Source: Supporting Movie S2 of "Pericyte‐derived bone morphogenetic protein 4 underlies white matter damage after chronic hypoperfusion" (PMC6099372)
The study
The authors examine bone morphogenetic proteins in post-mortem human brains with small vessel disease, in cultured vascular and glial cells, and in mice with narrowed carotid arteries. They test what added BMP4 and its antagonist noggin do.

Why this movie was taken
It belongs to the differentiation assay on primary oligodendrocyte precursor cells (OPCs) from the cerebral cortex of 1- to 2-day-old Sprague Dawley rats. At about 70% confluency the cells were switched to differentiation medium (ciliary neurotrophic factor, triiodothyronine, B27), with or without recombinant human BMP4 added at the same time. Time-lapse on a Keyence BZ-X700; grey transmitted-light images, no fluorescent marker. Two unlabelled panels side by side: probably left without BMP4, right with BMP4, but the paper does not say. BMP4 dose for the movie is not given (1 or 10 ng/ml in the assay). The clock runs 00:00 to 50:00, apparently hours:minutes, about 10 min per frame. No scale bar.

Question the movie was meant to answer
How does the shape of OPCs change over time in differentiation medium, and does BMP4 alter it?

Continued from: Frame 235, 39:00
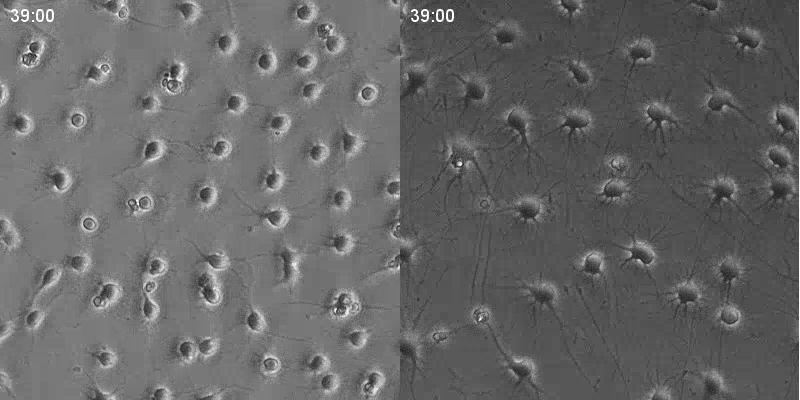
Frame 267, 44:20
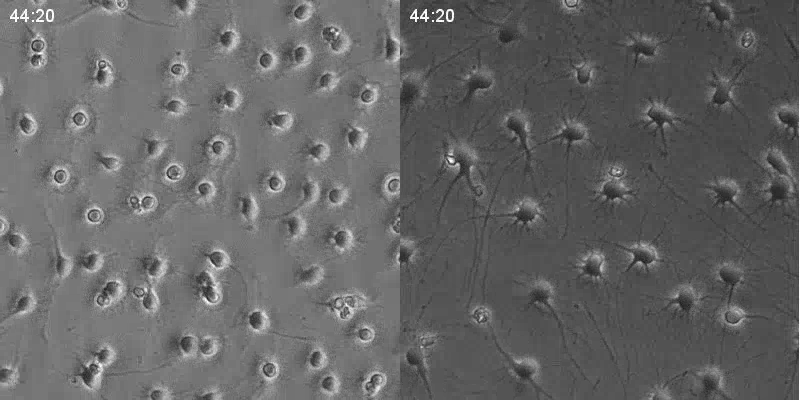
Precursors in the presumed control still divide late, while the presumed BMP4 field refines its arbors and shows no visible division. Near the control's right centre, a process-bearing cell is round at 39:20 and a pair at 39:30, and the pair born just before 39:00 draws apart below it; these daughters become spindle-shaped and move. Near the centre, another cell compacts by 40:50, is two-lobed at 41:40 and a pair by 42:30; one daughter then migrates left.

Other control somata are round, ringed, stationary and undivided, and at least one has a broad, faint fringe, so they may be maturing oligodendrocytes with fine arbors or early sheets. A granular cell crawls among them, passing several somata and doubling back before settling by about 42:40. It behaves like a live phagocyte carrying debris, perhaps microglia, which cultures from newborn rat brain commonly contain (PMC8019997).

In the presumed BMP4 field, the lower central cell favours one thick, long arm, and several neighbours gain distinct arms, consistent with continued arbor refinement but not decisive for fate. The rounded lower-right cell sends out a new process by 44:20, so it is alive. The upper right branched cell collapses to a bright body by 41:40 and never respreads, so it is probably dying.

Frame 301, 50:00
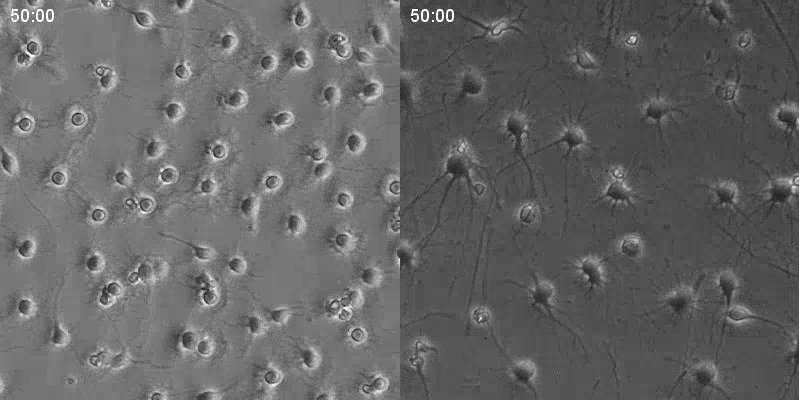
Branched cells in the presumed BMP4 field are now dying in quick succession, while the presumed control still divides. At least six cells there collapse to bright bodies: the upper central one by 46:30, one at the lower-left edge by 46:50, one at upper right by 47:30, a left-central one by 48:40, a lower central one by 49:00 and an upper left one by 50:00. At least two then swell into round, granular bodies by 50:00. No daughters appear, so this is probably apoptosis with secondary necrosis. BMP4, low density, spent medium or imaging stress could each contribute. Survivors keep stout arms, and the left-hand cell's arbor grows longer.

In the presumed control, two process-bearing cells round and become pairs by about 47:10 whose daughters separate; one extends a long leading process. Many round, ringed cells stay in place with fine, web-like fringes, probably early oligodendrocyte arbors.

The final shapes clearly differ: stout radiating arms versus fine webs. BMP4 diversion toward an astrocyte-like form is plausible, but density and the absence of markers leave fate unproven.

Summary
OPCs mature by leaving the cell cycle, giving up migration and building stable branches. At 00:00 both cultures contain compact precursors with few processes. Through about 14 h they divide and migrate in both fields: cells round up, split and repolarise within about an hour, and somata follow their leading processes. Branches formed in this period often reverse, so they serve mainly as steering.

Both fields slow together between about 12 and 20 h: the share of somata moving clearly in 10 min falls from over half to about 15–20%. By 23 h it is about 5% in the presumed BMP4 field, whose cells broaden and keep short radiating processes, while one control cell in five still moves until about 25 h. Cell cycles differ more. The last division I see in the presumed BMP4 field is complete by 17:00, after its cell number has roughly doubled, whereas the presumed control divides at least eight times between 23:10 and 27:00 and is still dividing at 47 h. Granular cells that crawl through the control are probably contaminating phagocytes.

By 50:00, many control cells have small round somata with fine, web-like fringes, probably early oligodendrocyte arbors. Surviving presumed BMP4 cells have larger, angular somata with stout arms, while at least eight neighbours collapsed between 37:30 and 50:00.

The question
The movie answers partly. In differentiation medium, OPCs change from motile, sparsely branched cells into largely stationary, many-process cells. The two fields share similar basic shapes at 00:00 and 10:00, begin to differ by 23:10 and differ clearly at 50:00: fine webs around small somata versus stout radiating arms on broader ones. If the right panel received BMP4, it altered the final shape, consistent with blocked oligodendrocyte maturation or diversion toward an astrocyte-like form. The paper's other OPC movie shows a similar broad, stout-armed form only in its right panel at 40:00, although both of its fields start similarly sparse, which makes starting density alone a weaker explanation. The movie cannot prove fate: panel identity is inferred in both movies, starting density differs here, each condition has one field, no lineage marker is present, and neither field shows clear membrane sheets.

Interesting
Cell-cycle exit looks earlier in the presumed BMP4 field, with no division seen after 17:00 while control cells continue. BMP signalling could promote exit, or lower density could reduce mitogenic contact. The absence of division is fairly clear, its cause uncertain; test with EdU pulses and Ki67 at matched densities, with noggin rescue.

Branches reverse readily before about 16 h but persist after about 20 h in the presumed BMP4 field. This could mark a commitment point, perhaps through microtubule stabilisation. The switch is fairly clear, its mechanism a guess; wash out BMP4 or add noggin at successive times, then score branch lifetime and GFAP or MBP.

Branched cells in the presumed BMP4 field die late, most between 46:30 and 50:00. This could reflect BMP4 toxicity, failed survival support in a sparse culture, or imaging stress. Collapse is clear, apoptosis probable, cause unknown; use a caspase-3/7 reporter with caspase inhibition, matched density and unimaged controls.

